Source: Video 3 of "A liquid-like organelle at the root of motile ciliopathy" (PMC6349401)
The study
The authors image multiciliated cells in the epidermis of Xenopus embryos to study dynein axonemal assembly factors (DNAAFs), cytoplasmic proteins needed to build the dynein motors of beating cilia. They examine cytoplasmic particles containing these proteins, which they call DynAPs (dynein axonemal particles), typically about 1-3 µm across.

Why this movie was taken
It is part of the basic description of the particles' physical behaviour. It is a time-lapse of a single DynAP, apparently in an untreated cell, shown in greyscale as one panel. Bright signal is a fluorescent-protein-tagged DNAAF: the caption says Heatr2, but the legend of the figure using stills from this movie says GFP-Ktu, so the label is uncertain. Live embryos were imaged by confocal microscopy at about stage 25-28. The data were smoothed, and there are no annotations, clock or scale bar. Frame interval and pixel size are not stated; many of the file's 434 frames are repeats (about 29 distinct).

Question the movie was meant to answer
How do the shape and outline of a single particle behave over time?

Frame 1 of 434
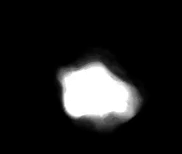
This multiciliated epidermal cell is concentrating a dynein assembly factor into one cytoplasmic particle, a DynAP. Such cells carry many beating cilia, each needing large numbers of axonemal dynein motors. From work in several organisms, the heavy, intermediate and light chains of these motors are known to be pre-assembled in the cytoplasm, with DNAAFs such as Ktu and Heatr2 acting alongside chaperones, before transport into cilia. Later work in Xenopus finds DNAAFs, chaperones and dynein subunits together in DynAPs (PMC7785291), though this movie reports only the tagged DNAAF (Heatr2 or Ktu).

The movie asks whether the particle holds its shape, as a solid aggregate would, or deforms and relaxes, as expected of a liquid-like condensate with no membrane.

At the start the DNAAF fills a single compact body. The contrast is cut off at both ends, so the surrounding cytoplasm looks empty and the core saturated: DNAAF in the cytoplasm, the degree of enrichment and the internal organisation are all hidden. The body is not a sphere: it has blunt corners, a shallow concavity along one flank and dimmer lobes at its margin, which may be thinner or out-of-focus parts of the particle. A drop at rest should round up under surface tension, so the particle may be caught mid-deformation, squeezed by neighbouring structures, or be rigid; one frame cannot decide.

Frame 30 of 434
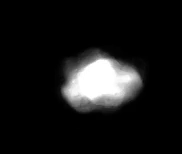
The DynAP is rearranging how its DNAAF-rich material appears inside an outer outline that changes much less. Its saturated core went from a broad, blunt block to an arch with finger-like extensions reaching into a dimmer zone, then to a core less than half its starting area with one short projection along a different flank. Over the same two distinct time points the whole particle stayed in one piece and kept nearly the same length, becoming slightly flatter, with its total area down by about an eighth. Material flowing inside a soft particle would do this, but a body of uneven thickness turning or shifting through the optical section would too, so a rigid aggregate is not yet ruled out. The particle has not rounded up, so surface tension alone does not set its shape.

The dimmer margin is now broader as the saturated core has shrunk. DNAAF may have spread within the particle, but movement through the focal plane or bleaching would look similar, so loss to the cytoplasm cannot be claimed.

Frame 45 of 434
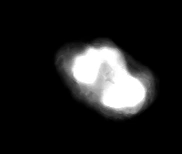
The DynAP has lengthened by about a quarter and partly divided its DNAAF-rich material within about one distinct time point. The single compact core is now two rounded lobes, joined by a curved bridge around one end of a cleft. The smooth, rounded lobes fit a soft, cohesive condensate, with surface tension rounding each end. Simple pulling should narrow the particle as it lengthens, yet it also became slightly wider and its visible area grew by more than a third, so it has probably been flattened or more of it has entered the optical section. The particle has not split: the bridge is continuous, and the cleft still holds intermediate DNAAF signal, so it may simply be a thinner region.

The saturated area has grown again, so the smaller core in the previous note did not reflect bleaching or lasting loss of DNAAF; internal redistribution or movement through focus explains it better. An arch also appeared earlier, so a rigid horseshoe-shaped body turning through the optical section remains possible. Complete separation or re-rounding would argue more strongly for fluidity.

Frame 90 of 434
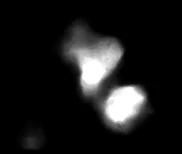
The DynAP first pulled its lobes back together, then stretched apart until it was almost two bodies. The DNAAF-rich lobes rejoined into one broad, irregular core by the next distinct time point, separated again across a zone of intermediate signal, and now sit apart with only a faint neck between them. Rejoining and then necking is what a soft, cohesive condensate would do. Because surface tension favours one rounded drop, the stretching probably needs outside force, such as cytoplasmic flow, cytoskeletal pulling or squeezing by organelles.

The halves differ: one is compact, while the other keeps a small DNAAF-rich core with dimmer, forked extensions. This large change in outline makes a rigid, tumbling horseshoe less likely, although a bridge leaving the focal plane could mimic fission, and lobes overlapping in depth could mimic fusion. A separate faint body also appeared nearby; it was not seen budding off, so it is probably another DynAP moving into view.

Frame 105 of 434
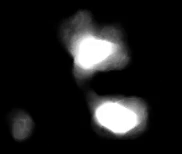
The DynAP is close to splitting in two: its halves have moved further apart within about one distinct time point, drawing the neck into a very faint, narrow thread. A tapered tip on each half points toward the other, as when a viscous liquid bridge is stretched and thins toward pinch-off. Outside forces probably pull the halves apart, while surface tension can then help drain the neck into them. Fission is not shown, because a trace of DNAAF signal still seems to span the gap, and a thicker bridge could lie outside the focal plane.

Each half is also reshaping independently. The forked half has a larger DNAAF-rich core, now set back from the neck and surrounded by dim lobes, while its partner's core has become a smoother, elongated oval. This fits redistribution within soft material, though movement through focus could contribute. The separate faint body has brightened and shifted but remains unconnected, supporting a second DynAP moving into view.

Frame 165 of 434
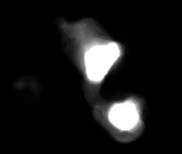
The DynAP's two halves appear to separate and then reconnect, so the thinning neck did not lead to lasting division. The thread stayed very faint, then a gap with no displayed DNAAF signal opened; by the next distinct time point a dim, fairly wide zone joined the halves again, and it has since narrowed and dimmed to a faint but continuous bridge. Soft condensates can pinch apart and re-fuse on contact. However, the cores moved only about 4% closer as the link returned, along the same flank, so a persistent link that briefly left the focal plane, or fell below the display threshold, is the likelier explanation. Only afterwards did the cores approach, by about a tenth, and they have not merged.

The forked half gives better evidence of deformability: its DNAAF-rich core went from a short bar to a three-armed body, then lost one arm, leaving a dim tail there. Neither half settles into a sphere, so outside forces probably keep reshaping them, although focal drift may contribute. The separate faint body faded, vanished and reappeared elsewhere, consistent with movement through focus.

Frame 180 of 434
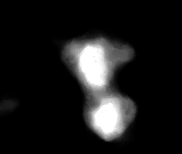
The DynAP is drawing its two halves back together, and its neck is thickening instead of breaking. Within about one distinct time point, the narrow, dim bridge has become a short, broad neck with several times the DNAAF signal, while the cores came only about a tenth closer. The larger half's elongated core has turned so that its long axis now points at its partner, bringing the two nearly into line. In a soft, cohesive condensate, surface tension would shorten and fatten such a neck once outside pulling eases, though cytoplasmic motion may be pushing the halves together. The two DNAAF-rich cores remain separate, so fusion is incomplete.

Both halves also changed internally: their saturated cores narrowed while intermediate signal widened around them. The formerly forked half lost its long dim tail and now has blunt lobes on both sides of its core. DNAAF-containing material may be flowing from the cores into the lobes and neck, but a shift in focal plane could also blur the cores and brighten the bridge.

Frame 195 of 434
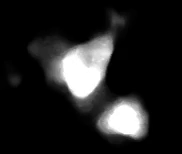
The DynAP has reversed its brief re-coalescence: within about one distinct time point its halves have swung about 30° around each other and moved about 15% apart, and the thick neck has faded to a dim strip of DNAAF signal. The thickening neck in the previous note was therefore not the start of lasting fusion. Repeated stretching and recoil fits a soft body in which surface tension competes with fluctuating outside forces, probably from cytoplasmic motion, the cytoskeleton or neighbouring organelles. The bridge leaving focus could also contribute.

The larger half now extends in several directions. Its DNAAF-rich core is broader and wedge-shaped, a dim lobe spreads from one flank, and a strong new projection tapers to a faint strand reaching a small, dim body. This could be material being pulled off, or a neighbouring DynAP coming into focus and touching it; budding is not established. The larger half's visible area and DNAAF signal both rose by about half, while the smaller half's hardly changed. Drawing out the same material cannot add that much signal, so part of this growth is probably previously unseen material entering the optical section.

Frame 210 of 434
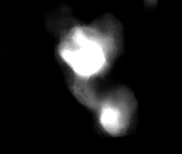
The DynAP has strengthened the bridge between its halves and pulled in the strong projection from its larger half. Within about one distinct time point the smaller half swung back by most of the angle it had just turned, at almost the same distance, and the dim strip of DNAAF signal became a broad, curved neck with about twice the signal. The tapering projection gave way to a faint, rounded lobe. The strand to the small body is gone, and a dim body now lies farther away at the edge of view. If it is the same one, it was probably a neighbouring DynAP rather than attached material, though detachment cannot be excluded.

The larger half's DNAAF-rich core has rounded along two sides while sending two prongs from another flank, without a change in its area, so surface tension and local deforming forces probably act together. The smaller half's core has shrunk to about a quarter beside a wide, dim lobe. Because the larger half lost displayed signal too, flow through the neck into it is not supported; spreading into the lobe and neck, or tilting out of focus, is likelier.

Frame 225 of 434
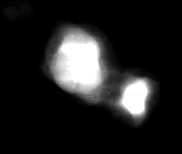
The DynAP's halves are pivoting around each other while staying joined. Within about one distinct time point the smaller half swung roughly a third of a right angle around its partner, with little change in the distance between their cores. The curved neck gave way to a shorter, broader and dimmer zone of DNAAF signal, and a blunt lobe on the larger half beside it may be old neck material being drawn back in. A hinge-like swing without separation fits a soft link in moving cytoplasm, although two touching droplets, or a bridge partly out of focus, could look the same.

The larger half has drawn in both prongs, leaving a blocky core within a smoother, rounder envelope, as surface tension would favour. The smaller half's core has more than tripled in area and its wide dim lobe has largely gone. Both halves gained displayed signal together, so this is not exchange between them; gathering within each half, with more of the particle in focus, is likelier.

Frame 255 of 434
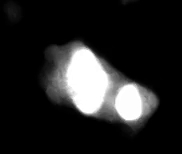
The DynAP is drawing its halves together again, and both DNAAF-rich cores are becoming smoother. At first the link dimmed while the larger core stretched into a wedge with one short side arm and the smaller one rounded up. By the next distinct time point the distance between cores had shrunk by about a quarter, mostly because the larger half moved in. The link is now a much brighter bridge about as wide as the smaller half, giving both cores a shared envelope.

The side arm has gone, leaving two smooth ovals, as expected if surface tension is gaining over local deforming forces. Dim, uneven lobes remain on the outer sides of both halves, so relaxation is incomplete. The cores have not fused, and an earlier thick neck proved temporary. Most of the cores' enlargement came in the first step, while the link was dimming; when the bridge then filled, the total displayed signal barely changed, so a general gain in focus does not explain the filling well. The distant faint body vanished and returned, again consistent with a separate DynAP crossing the focal plane.

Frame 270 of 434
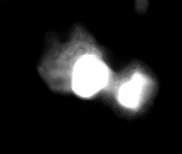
The DynAP is re-forming a waist between its halves, so the shared envelope was another temporary state. Within about one distinct time point the broad bridge narrowed, with a concave notch on each side, yet it kept its DNAAF signal along the middle and the two cores stayed about the same distance apart. Pulling apart therefore does not explain this narrowing well. Drainage of the bridge into the halves is not supported either, because neither half gained displayed signal. Pinching by neighbouring structures, or the bridge's edges leaving focus, is likelier.

The halves are changing in opposite ways. The larger half's DNAAF-rich core shortened by about a third into a rounder body, while its dim outer lobes spread and grew blunt points. The smaller half's smooth oval core gained a prong and notch. Local forces are probably still reshaping soft material, and surface tension has not won across the whole particle. Spread of DNAAF from the larger core into its lobes is possible, but this half lost about a fifth of its displayed signal, so part of it has probably tilted or moved out of focus.

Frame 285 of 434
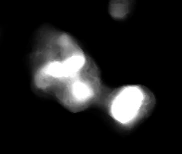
The DynAP is moving its halves apart again while dividing the DNAAF-rich material within the larger one. Within about one distinct time point the halves' centres separated by about a quarter and the link dimmed to about a third of its previous level. The larger half's rounded core became a bent bar plus a smaller rounded lobe, still joined by intermediate signal inside one longer, dim envelope. The rounding in the previous note was therefore temporary. Soft material squeezed or stretched locally, probably by moving cytoplasm or organelles, could redistribute this way, but uneven thickness or a tilted particle could also make one core look split.

The smaller half has instead lost its prong and notch and relaxed into a smooth oval, as surface tension would favour where outside forces ease. Its saturated core enlarged as the larger half's shrank, but the total displayed signal of each half stayed almost constant. That points to rearrangement inside each half, not transfer across the fading link. The separate body brightened and moved closer, still unconnected.

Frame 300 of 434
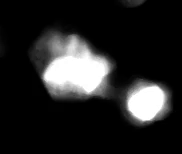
The DynAP's larger half has rejoined its divided DNAAF-rich material, so the internal split was as short-lived as earlier divisions. Within about one distinct time point, the bent bar and separate lobe became one broad core, with a shallow notch on one side, and the envelope around the former lobe drew in. Soft material recoiling under surface tension once local stretching eased would do this, but tilting could also make two lobes overlap in depth.

The smaller half has relaxed from an oval to a nearly round core as it moved away, and the link has dimmed by about half to a faint haze with a blunt stub on the larger half. Freed from its partner's pull, a liquid-like body would round up this way. Complete separation is not shown.

The larger half's displayed signal rose by about a quarter while the smaller half's also rose slightly, so exchange across the bridge is not supported. Inward flow from the dim envelope would not by itself add signal, so more of the larger half has probably come into the optical section as it gathered.

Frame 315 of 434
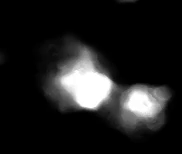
The DynAP is drawing its halves together once more, and the nearly lost link has returned as a broad but dim zone of DNAAF signal. Within about one distinct time point the distance between cores fell by roughly 30%, mostly because the larger half moved in, as in the earlier re-approach. Elastic or surface-tension recoil through a persistent link could do this, but cytoplasmic motion could equally push the halves together.

The larger half's core has changed from a long, notched bean to a compact, diamond-like body with one short arm, and its far-side lobes have faded. Soft material gathering toward its partner would look this way, but its core lost about a quarter of its area and the half about a fifth of its displayed signal, so part of it has probably left focus.

The smaller half's near-round shape did not last: its saturated core has shrunk to about a third of its area amid several blunt, dim lobes. DNAAF may have spread into these lobes, since the half as a whole widened and lost little signal, though defocus or tilting could contribute. Both cores shrank, so transfer between halves remains unsupported.

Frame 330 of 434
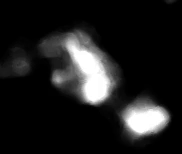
The DynAP has reversed its latest re-approach: within about one distinct time point the distance between its cores grew by about a third, and the link faded to a barely detectable haze. Its larger half was stretched at the same time. The compact, diamond-like core became a long bar pointing roughly toward the partner, with a slight waist, a rounded near end and a tapered far end. The core lengthened by nearly half while narrowing by about 40%, and the half's total displayed signal stayed almost constant, as when soft material is drawn out along its length, so outside forces are probably dominating again.

That half also shows a dim arm bending from its far end and a small knob on a dim stalk, with a darker gap between them. These may be drawn-out material or neighbouring bodies touching it; budding is not established. Another faint body has appeared nearby without touching, so neighbours are present.

The smaller half's core enlarged into a smooth, blunt oval as most of its dim lobes disappeared. Its displayed signal did not rise, which fits material gathering within it better than improved focus or transfer from its partner.

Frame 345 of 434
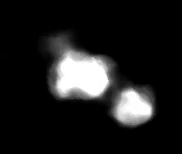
The DynAP's larger half has recoiled from its stretched state, gathering its DNAAF-rich material into one broad core within about one distinct time point. The waisted bar became a wide, four-cornered body with shallow hollows on opposite flanks, now filling the area where the dim arm and stalked knob had enclosed a darker gap. The half's visible area shrank by about a sixth while its total displayed signal stayed nearly constant, as expected when the same material gathers in. The knob is gone and the arm is only a faint smear, so these were probably extensions drawn back in rather than neighbours, though overlap in depth remains possible. Surface tension would favour such gathering, but the corners suggest that local forces still act or relaxation is incomplete.

The smaller half moved closer, reducing the distance between cores by roughly 15%, and the link has brightened from barely detectable haze to a dim, continuous zone. This half's envelope is rounder, while its saturated core shrank from an oval to a triangle beside a broad zone of intermediate signal. Its displayed signal hardly changed, so internal redistribution or tilting explains this better than transfer to the larger core.

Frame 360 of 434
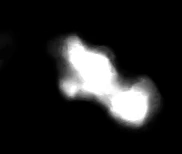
The DynAP is rejoining its halves through the strongest link since they pulled apart. Within about one distinct time point, the faint haze between them became a short, broad neck with DNAAF signal close to that of the cores, leaving almost no gap. The distance between core centres fell only about 15%, so much of the closure came from reshaping: the larger half changed from a wide, four-cornered body to a diagonal one extending toward its partner. A liquid-like neck could fill this way under surface tension, but earlier thick necks were temporary, so lasting fusion is not established.

The larger half's outer corner now appears as a small lobe with its own DNAAF-rich spot, still joined by intermediate signal. It was probably left behind as the core elongated, though it could be a touching neighbour.

The smaller half's triangular core grew into a rounded block. Inflow through the neck is possible, but the larger core did not clearly shrink, so redistribution or better focus is likelier.

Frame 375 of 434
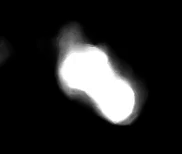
The DynAP has gone beyond the thick neck of the last interval: its two DNAAF-rich cores now form one continuous, smooth dumbbell, for the first time since the halves pulled apart. Within about one distinct time point the neck filled with saturated signal and widened to roughly two thirds of the larger half's width, while the core centres moved only slightly closer. Filling and broadening of a neck, with smooth concave flanks, is what surface tension does when liquid-like bodies coalesce. This is the movie's strongest sign of fusion, but saturation hides whether contents are mixing, and overlap in depth could look similar.

The larger half has rounded up, and its small side lobe is no longer distinct, so that lobe was probably attached material drawn back in. Its formerly bright outer tip is now a dim, blunt lobe, probably a drained extension or one leaving focus. The total saturated area grew, so better focus or thickening may contribute.

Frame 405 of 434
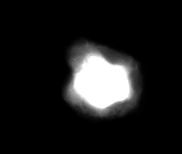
The DynAP appears to have merged its two halves into one compact body, so the dumbbell did not pull apart as earlier necks had. First the whole particle swung about 20° toward a new axis and its waist filled out, leaving a thick, irregular bar of DNAAF-rich material. By the next distinct time point the bar had shortened to a single core only slightly longer than wide, with no trace of two lobes. Neck filling followed by shortening is how a liquid-like droplet relaxes under surface tension, and this is the movie's fullest such sequence.

The core still has about five blunt corners and a notch, so rounding is incomplete or local forces still act. Its saturated area fell by nearly a third and the whole particle's displayed signal by about a quarter over these two time points, while the dim rim did not grow in area. Spread of DNAAF into the envelope therefore does not explain the loss. Material may have thickened in depth, where saturation hides it, but a dumbbell tilting end-on would also look shorter, smaller and dimmer in total, so complete fusion is not proven.

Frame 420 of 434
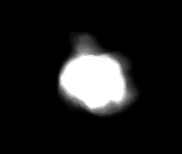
The DynAP remains one body, which modestly strengthens the case that its halves fused, but it has not become rounder overall. Within about one distinct time point the deep notch between two corners of the DNAAF-rich core filled, and that side became a broad, smooth arc, as surface tension would favour; at the same time the core grew slightly more elongated. A tilted dumbbell might have shown two lobes again as it turned; none reappeared, though one time point is a short test.

The saturated core grew by roughly a fifth while the dim envelope narrowed along most flanks, so its earlier shrinkage was not lasting loss of DNAAF. Envelope material has probably gathered back into the core, although better focus would look similar. The particle is now within a few percent of its starting area and displayed signal, so its excursion into two halves ended without detectable net loss, as far as saturation lets us see.

Relaxation is not uniform: a small new notch indents the opposite margin, and a broad dim lobe has narrowed into a blunt extension. Local forces are probably drawing out soft material there, but a neighbouring DynAP partly out of focus is possible; budding is not shown.

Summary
Multiciliated cells need many dynein motors for their cilia, and other work shows that DNAAFs help assemble these in the cytoplasm and gather with chaperones and dynein subunits in DynAPs (PMC7785291). Here a tagged DNAAF (Heatr2 or Ktu) stays concentrated in one DynAP. The time scale is unknown, so times are frame numbers.

The DynAP began as one compact, blunt-cornered body (frame 1). Its DNAAF-rich core formed arches and lobes by frames 15-45, and the whole was nearly two bodies by frames 90-105. A gap without displayed signal opened at 135, but a bridge had returned by 150. From there to frame 345 the halves repeatedly approached, separated and swung around each other while each changed shape: they shared an envelope at 255 and were linked only by faint haze at 330. A broad neck formed at 360, became a dumbbell at 375, and shortened into one body by 405. At 420 it remained one body, with a notch filled but no rounder overall, and within a few percent of its starting area and displayed signal. Surface tension probably competes with fluctuating forces from the surrounding cytoplasm, though no force was measured.

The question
The particle's outline changes continually but mostly cohesively: it stretches, necks, extends and withdraws lobes, apparently divides, and gathers again. The movie answers the descriptive question clearly within the imaged plane. Frames 1, 165, 255, 330 and 420 show the range of shapes, and 360-405 show the fullest neck-filling and shortening sequence.

It only partly answers whether the particle is liquid-like. The best evidence for real deformation is at 315-345, where the larger half drew out into a bar and gathered again while its displayed signal stayed nearly constant. At other times a half gained or lost a fifth to a half of its displayed signal in one step (180-195, 255-270, 285-315), so movement through the optical section is also shaping what is seen. The reshaping argues against a rigid aggregate, but a soft gel, or neighbouring particles touching, remains possible. Saturation hides mixing, movement through focus can mimic fission and fusion, and this is one particle. It never became a sphere.

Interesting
1. The halves stayed close and reconnected after the link vanished or almost vanished (105-150, 330-375). At 135-150 the link returned with almost no approach of the cores, which favours a thin tether that had left view over true fission; confinement by nearby structures may also favour re-fusion. Confidence is low to moderate; fast volumetric imaging, with photoconversion of one half, would test continuity and mixing.

2. The particle never settled into a sphere, and its halves often deformed independently. Local active forces may keep it out of shape equilibrium and stir its contents; in oocytes, cytoskeleton-driven stirring increases surface fluctuations and collisions of nuclear condensates (PMC9424315). Slow viscoelastic relaxation could also contribute. Confidence is moderate that it is out of equilibrium, low about the cause. Acute actin or microtubule disruption, with tracking of nearby organelles, would test this.

3. DNAAF-rich cores sometimes shrank while intermediate signal broadened around them (for example 165-180). Material may move between dense and dilute zones, or the particle may simply change thickness or focus. In other work DNAAFs label the same DynAP area as one another while dynein subunits occupy sub-regions (PMC7785291), so a bright DNAAF core need not be a separate compartment. Confidence is low; unsaturated three-dimensional imaging with a second DNAAF and a dynein subunit, plus photobleaching, could distinguish these.

